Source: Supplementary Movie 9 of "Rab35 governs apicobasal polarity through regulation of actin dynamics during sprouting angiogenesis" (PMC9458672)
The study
The authors use human umbilical vein endothelial cells (HUVECs), in flat culture and in 3D sprouts, and zebrafish to test what the trafficking protein Rab35 does in blood vessel sprouting, including its relation to actin.

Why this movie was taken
To follow where Rab35 goes over time in a living cell in 2D culture. The cell expresses GFP-Rab35 (GFP, shown green), LifeAct-TagRFP647 (far-red label for filamentous actin, evidently the red channel; the colour key is not stated) and mito-LAMA, a drug-switchable GFP-binding nanobody targeted to mitochondria. It is designed to hold GFP-tagged protein there until trimethoprim (TMP) is added. No knockdown is described. Single merged panel. The printed clock runs from 0 to 655 sec over 132 frames, about 5 s apart; "+TMP" is printed in the last frame, but the exact time of addition is not stated in the text. No scale is given.

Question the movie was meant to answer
How is GFP-Rab35 distributed in the cell, relative to actin, before and after TMP?

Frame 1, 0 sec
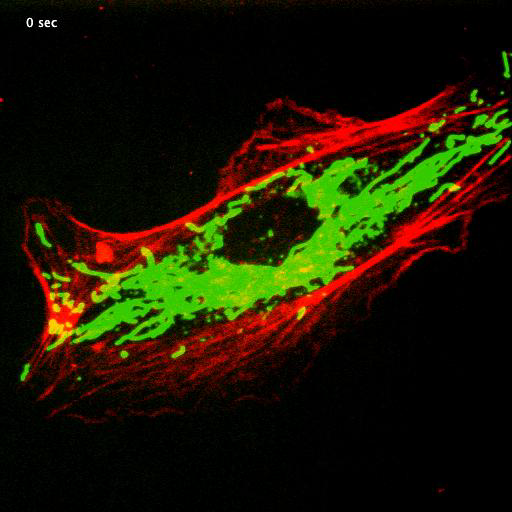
Rab35 is a small GTPase that, in other cell types, cycles between GDP-bound and GTP-bound states, sits by its lipid tail on the plasma membrane and endosomes, and helps control recycling and local actin assembly. In this endothelial cell it has been taken away from those sites. The mito-LAMA nanobody on the mitochondrial surface grips the GFP tag, so GFP-Rab35 now outlines the mitochondrial network: a dense mass of threads packed around the dark nucleus, bundles running along the cell's long axis, and short isolated rods toward both ends. Little or no GFP-Rab35 is detectable along the cell edge, so capture looks nearly complete, though a dim free pool could be hidden beside such bright mitochondria.

LifeAct shows an intact actin skeleton, with thick contractile bundles along both flanks, finer stress fibres beneath, thin ruffled edges and a dense actin patch at the narrow end. Mitochondria overlap that patch, but this probably reflects crowding there rather than Rab35 binding actin. The cell's endogenous Rab35 is untagged and should be unaffected.

TMP should make the nanobody let go. The test is where freed Rab35 then settles, and whether that place is rich in actin.

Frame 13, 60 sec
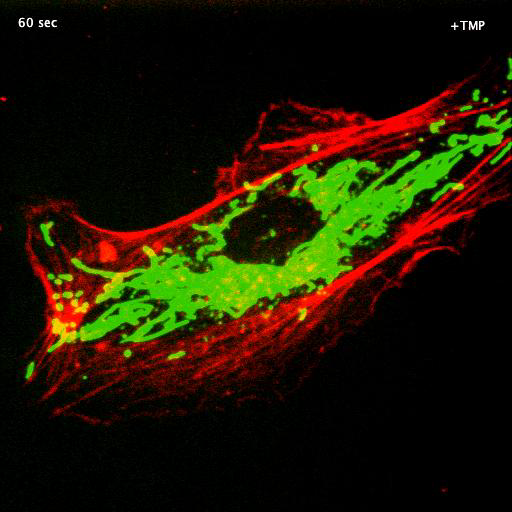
The nanobody still holds GFP-Rab35 on the mitochondria, and this first minute is essentially the captured baseline. The +TMP label is absent at 50 sec and present now, so the drug has only just been added. GFP-Rab35 still traces the threads and rods, with no detectable rise in the cytosol or along the cell edge. TMP probably needs more time to enter the cell and displace the GFP tag.

The mitochondria carrying Rab35 remain mobile: beside the nucleus, small pieces resolve into a more continuous branched thread, though movement into the focal plane could look like fusion. Actin also keeps turning over at the margins, where thin ruffles change shape while the thick flank bundles persist. Actin puncta over the perinuclear mitochondria look clearer now, but the field shifted slightly at drug addition, so a focus change could explain this. The ruffling began before TMP, so it is not evidence of a response to Rab35 release.

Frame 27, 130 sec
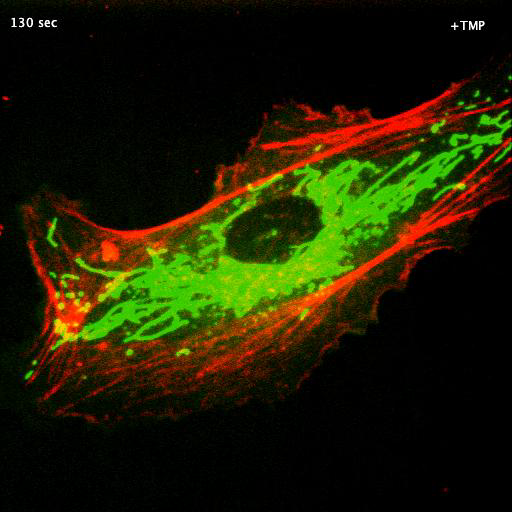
TMP is now loosening the nanobody's grip, and GFP-Rab35 is starting to leave the mitochondria. A GFP haze first rises in the cytoplasm right beside the perinuclear mitochondria at about 75–80 sec, is detectable in the inner lamellae by about 90–100 sec, and reaches the outer margin and narrow-end sheet only at about 110–115 sec. The first lag, some 20 seconds after the label, fits the time TMP needs to enter and displace the tag. The further half minute to the edge suggests that Rab35 spreads outward slowly, as a membrane-bound or repeatedly recaptured protein would, rather than mixing at once like a freely soluble one. The threads and rods look slimmer and less saturated by 130 sec, but most detectable Rab35 is still mitochondrial, so release is partial.

The nuclear area brightens too but stays darker than the surrounding cytoplasm. In other cells, GDI keeps lipid-tailed Rabs soluble; the haze could be this complex, protein on plasma membrane above and below, or both. GFP now overlaps the flank actin bundles and faintly the ruffled margins, but a general haze would do that without actin binding. Ruffles continue to fold and the lower margin becomes more scalloped, which cannot yet be attributed to Rab35 release.

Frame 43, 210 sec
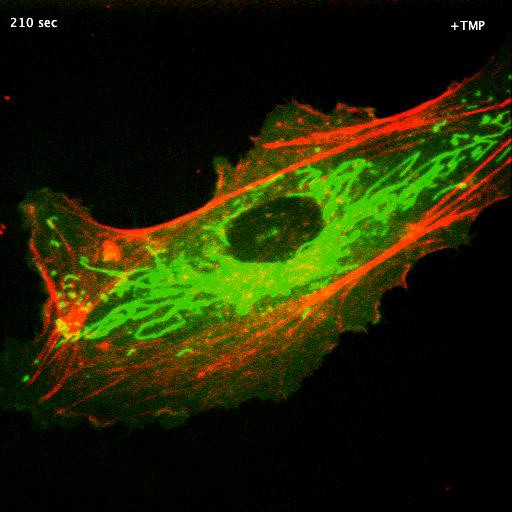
TMP keeps freeing GFP-Rab35, and the released pool now fills the cell out to its margins. Its signal rises gradually across the cytoplasm and both flank lamellae, while mitochondrial threads thin and gaps open between them. Because the two trends coincide, transfer off mitochondria explains them better than focus drift. The perinuclear network still holds much of the protein.

Rab35 now fills the thin sheet at the narrow end and along the lower margin, in places beyond the strongest LifeAct. Much of that sheet was faintly present before, so Rab35 is mostly revealing it rather than making it grow. Signal this strong in such thin regions hints at plasma membrane binding. The dark nucleus cannot decide, since a soluble Rab35–GDI complex would probably also be excluded.

The margins lose actin as Rab35 arrives. LifeAct in the ruffled upper-flank, lower-flank and narrow-corner edges, steady through the first minute, has fallen by roughly a quarter to a third, while the thick bundles keep their signal, so bleaching is not the reason. The ruffles are probably subsiding, which could follow Rab35 release, TMP itself or ordinary turnover. Stress fibres persist without clear Rab35 tracks, and small actin puncta become clearer in the upper lamella.

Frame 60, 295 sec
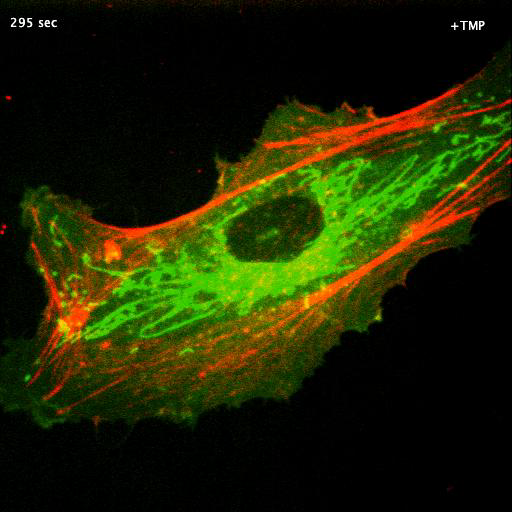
TMP continues to shift GFP-Rab35 from mitochondria to the cell periphery, gradually and still incompletely. The threads grow slimmer and dimmer and the isolated rods near the narrow end fade, while the lamellae on both flanks brighten. The dense mass beside the nucleus still retains much of the protein.

The freed Rab35 is no longer just an even haze. It now stands out at small folds and tips of the margin, notably the ruffling corners of the narrow end and points along both flanks. This strengthens the case for plasma membrane binding, because folds stack membrane, whereas soluble protein should follow cell thickness. Folding alone could concentrate the signal, so selective recruitment is unproven. Some of these spots also contain LifeAct, but the thick stress fibres still gain no distinct Rab35 tracks.

Mitochondria keep remodelling: one closed loop opens into a lengthening hairpin, through fission or movement out of focus. The cell outline changes only locally, so release has not yet triggered broad spreading.

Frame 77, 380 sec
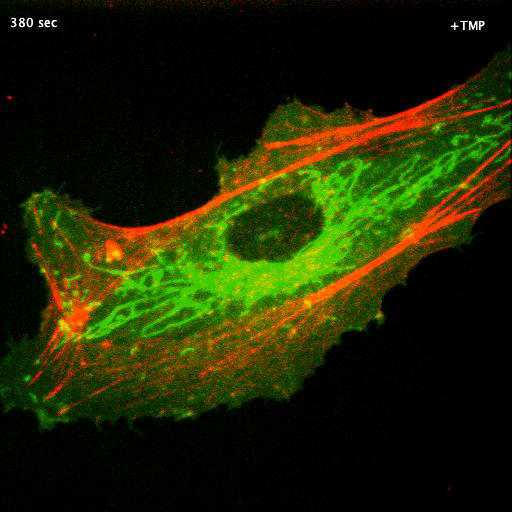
TMP is still moving GFP-Rab35 off the mitochondria, slowly and without a sudden phase. The threads become finer and dimmer, exposing gaps near the nucleus, while the GFP signal in both flank lamellae and the narrow-end sheet rises slightly. The perinuclear mass and isolated rods still hold protein, so some GFP-Rab35 remains captured.

The freed Rab35 increasingly marks the cell surface. It outlines the ruffling corner of the narrow end and its fine spikes, supporting plasma membrane binding, although stacked membrane could still account for the brightest folds. Small GFP spots also stand out in the lower lamella, some overlapping LifeAct. They may be endosomes or membrane folds, but residual mitochondrial pieces are possible.

Actin shows no matching rise. LifeAct weakens at the upper-flank ruffle tips while Rab35 remains there, so Rab35 does not simply follow the densest actin. The thick bundles persist, and the cell outline changes only locally.

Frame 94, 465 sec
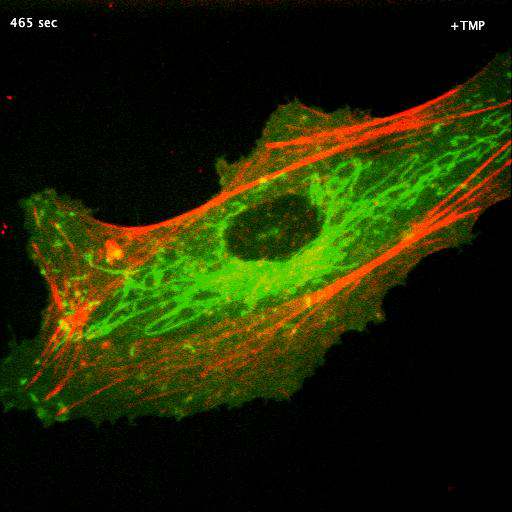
TMP release has slowed toward a plateau, with GFP-Rab35 now split between plasma-membrane-like sites and a mitochondrial pool that persists. The peripheral sheets stay filled with Rab35 and gain little more. Isolated mitochondrial rods near the narrow end dim slightly, but the perinuclear network remains strongly labelled. The nanobody may be approaching a balance between binding and release, or Rab35 may simply have been most concentrated there; the movie cannot separate these.

Rab35's bright surface spots are not fixed. Those at the narrow-end corner and lower margin soften as the folds there relax, while a small upper-flank projection rounds into a Rab35-rich lobe with little LifeAct. Rab35 therefore follows changing membrane shape, which favours stacked membrane over stable actin-bound sites. One short arc in the lower lamella bends into a V, so it is probably a leftover mitochondrion rather than an endosome.

Thick actin bundles persist without Rab35 tracks. The finer lower stress fibres persist too, with no clear gain in definition, and the edge ruffles that had lost LifeAct earlier stay flat.

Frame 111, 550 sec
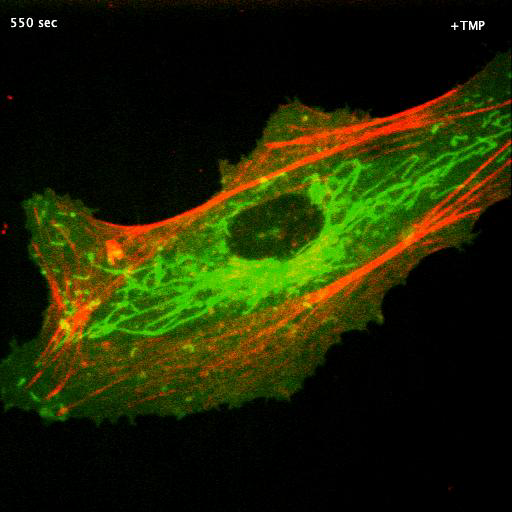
The split of GFP-Rab35 between cell surface and mitochondria has largely reached a plateau. The lamellae and narrow-end sheet stay filled without a clear further gain, and the perinuclear network remains strongly labelled, so release is still incomplete some eight minutes after TMP.

That residual label reports mitochondrial dynamics. A thin tubule grows from the bundle near the actin patch toward the tip of the hairpin, crosses the gap within about 20 seconds and appears joined to it by 500–505 sec. A gap is open again from about 530 to 540 sec, and the two look continuous once more at 545–550 sec. This could be transient fusion, but end-to-end touching or overlap would look the same without a matrix marker. It probably reflects ordinary mitochondrial motility rather than Rab35 release.

At the surface, the Rab35-rich lobe on the upper flank shrinks and a bright spot on the lower margin fades, again suggesting that Rab35 follows membrane folds. The thick actin bundles persist without Rab35 tracks, and the cell shows no broad spreading.

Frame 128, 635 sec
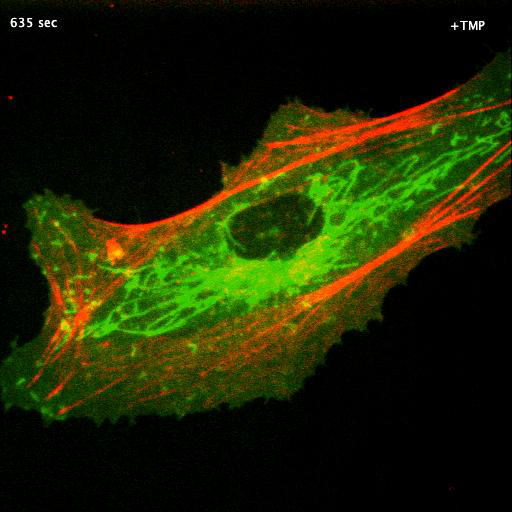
The split of GFP-Rab35 between cell surface and mitochondria holds at its plateau. The lamellae and narrow-end sheet gain no clear signal, and the perinuclear network stays strongly labelled, so about ten minutes of TMP has still not emptied the nanobody.

The mitochondria that retain Rab35 keep moving around the nucleus. A thin tubule buds inward from the cluster at one nuclear shoulder at about 565 sec, lengthens across the edge of the nuclear area over the next 20 seconds and then persists, while a curved thread emerges along the opposite nuclear rim from about 585–590 sec and lengthens. They probably lie over or under the nucleus. Lengthening step by step from one end favours real extension over a focus change, though the finer lower stress fibres do look slightly less distinct at the end. The tubule–hairpin contact stays continuous, making fusion somewhat more likely than a brief touch.

Near the narrow-end actin patch, the mixture of GFP rods and dots largely persists: one joined pair separates into two dots, one short piece curls into a hook, and the longest rod keeps its shape. These are probably residual mitochondrial pieces rather than a new set of endosomes. The thick actin bundles and cell outline barely change.

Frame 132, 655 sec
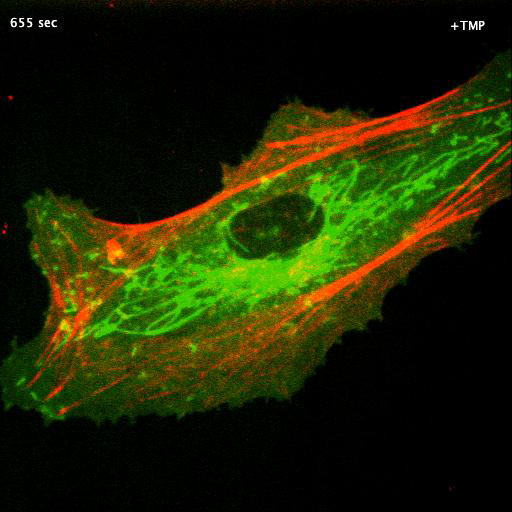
The system has settled, with no net redistribution of GFP-Rab35 in these last 20 seconds. Freed Rab35 still fills the thin sheets out to their spiky margins, while the nanobody still appears to hold a large share on the perinuclear mitochondria. Those mitochondria keep making small rearrangements: the thread along the nuclear rim persists, the tubule-hairpin contact stays continuous, and small loops in the network near the actin patch shift shape.

Over the whole movie, TMP moved Rab35 from near-complete mitochondrial capture to a surface-like distribution within minutes, though incompletely. Its signal in thin lamellae and membrane folds suggests plasma membrane binding, but without a membrane marker a soluble fraction cannot be excluded. Rab35 shares the actin-containing margins yet never decorates the thick stress fibres, so any link to actin is probably local to the membrane. Release brought no broad spreading and left the thick bundles in place, but actin at the edge did change: the LifeAct-rich ruffles of the first two minutes subsided, losing about half their edge signal by 380 sec, and have not returned. The timing overlaps Rab35's arrival, but nothing here shows that Rab35 caused it, and the endogenous Rab35 was presumably working throughout.

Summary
Rab35 acts where its lipid tail and partner proteins place it on membranes; in macrophage-like cells a basic cluster near that tail directs it to the plasma membrane (PMC7450177). Here mito-LAMA overrides that address by gripping the GFP tag at mitochondria, and TMP loosens the grip. From 0 to about 60 sec, GFP-Rab35 outlines mitochondria almost exclusively, while LifeAct shows thick flank bundles, finer stress fibres and ruffled margins. TMP is first labelled at 55 sec. A haze rises beside the perinuclear mitochondria from about 75–80 sec, in the inner lamellae from 90–100 sec and at the outer margin from 110–115 sec. Half of the final rise is reached at about 125 sec near the nucleus, 145–175 sec in the inner lamellae and 205–245 sec in the outer sheets, so Rab35 spreads outward gradually. By 295–380 sec it highlights folds and fine spikes while mitochondrial threads dim. Redistribution slows by about 465 sec and is nearly flat from 550 to 655 sec, with a strong perinuclear pool remaining. Meanwhile the LifeAct-rich edge ruffles subside between about 100 and 380 sec. Mitochondria keep moving, thick actin bundles persist, and the cell does not spread broadly.

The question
The movie answers this partly. Before TMP (0 sec), GFP-Rab35 is mitochondrial and nearly absent from the actin-rich margins; its overlap with the narrow-end actin patch probably reflects crowded mitochondria. After TMP (130, then 380–655 sec), it spreads through the cytoplasm and thin lamellae to the spiky edge, while a perinuclear share persists. That end state resembles the GFP-Rab35 cell without mito-LAMA in Supplementary Movie 8, where before drug the protein fills the whole cell area to its edges and is dimmer over the nucleus. It shares peripheral regions with actin but forms no distinct tracks along stress fibres, and it extends beyond strong LifeAct at the narrow end. The relocation is clear. Plasma membrane binding is likely, and the slow outward spread supports it, although recapture by mitochondria could also slow it. Without a membrane marker it is unproven, and a merged, partly saturated image cannot establish actin association.

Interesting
1. A rounded actin-rich body near the narrow end looks almost purely LifeAct-positive at 0 sec but also GFP-positive by 380 sec, rising more than the cytoplasm beside it. Freed Rab35 may join an actin-associated endosome or membrane fold. Confidence is low, since haze overlaps it and greater thickness could explain the excess. Separate channels, z-stacks and an endosome or dextran label would test this.

2. LifeAct-rich ruffles, steady for the first minute or more, lose about half their edge signal between about 100 and 380 sec and give way to smoother, finely spiked margins. Ruffled edges also become finely spiked after TMP along parts of the cells in Supplementary Movies 10 and 11, where fading of the second label prevents a fair intensity comparison. The change is clear, but the cause is not: Rab35 release, TMP itself, imaging stress or ordinary turnover. Compare TMP with captured GFP alone, vehicle, and inactive Rab35.

3. The perinuclear GFP pool stays dense while peripheral mitochondria thin. It could be still-captured protein, or freed Rab35 partly gathering on recycling endosomes or Golgi; the cell without mito-LAMA in Supplementary Movie 8 also has a brighter area beside the nucleus. Confidence is moderate that the pool persists, low about its identity. Mitochondrial, recycling-endosome and Golgi markers, more TMP and longer imaging would separate these.

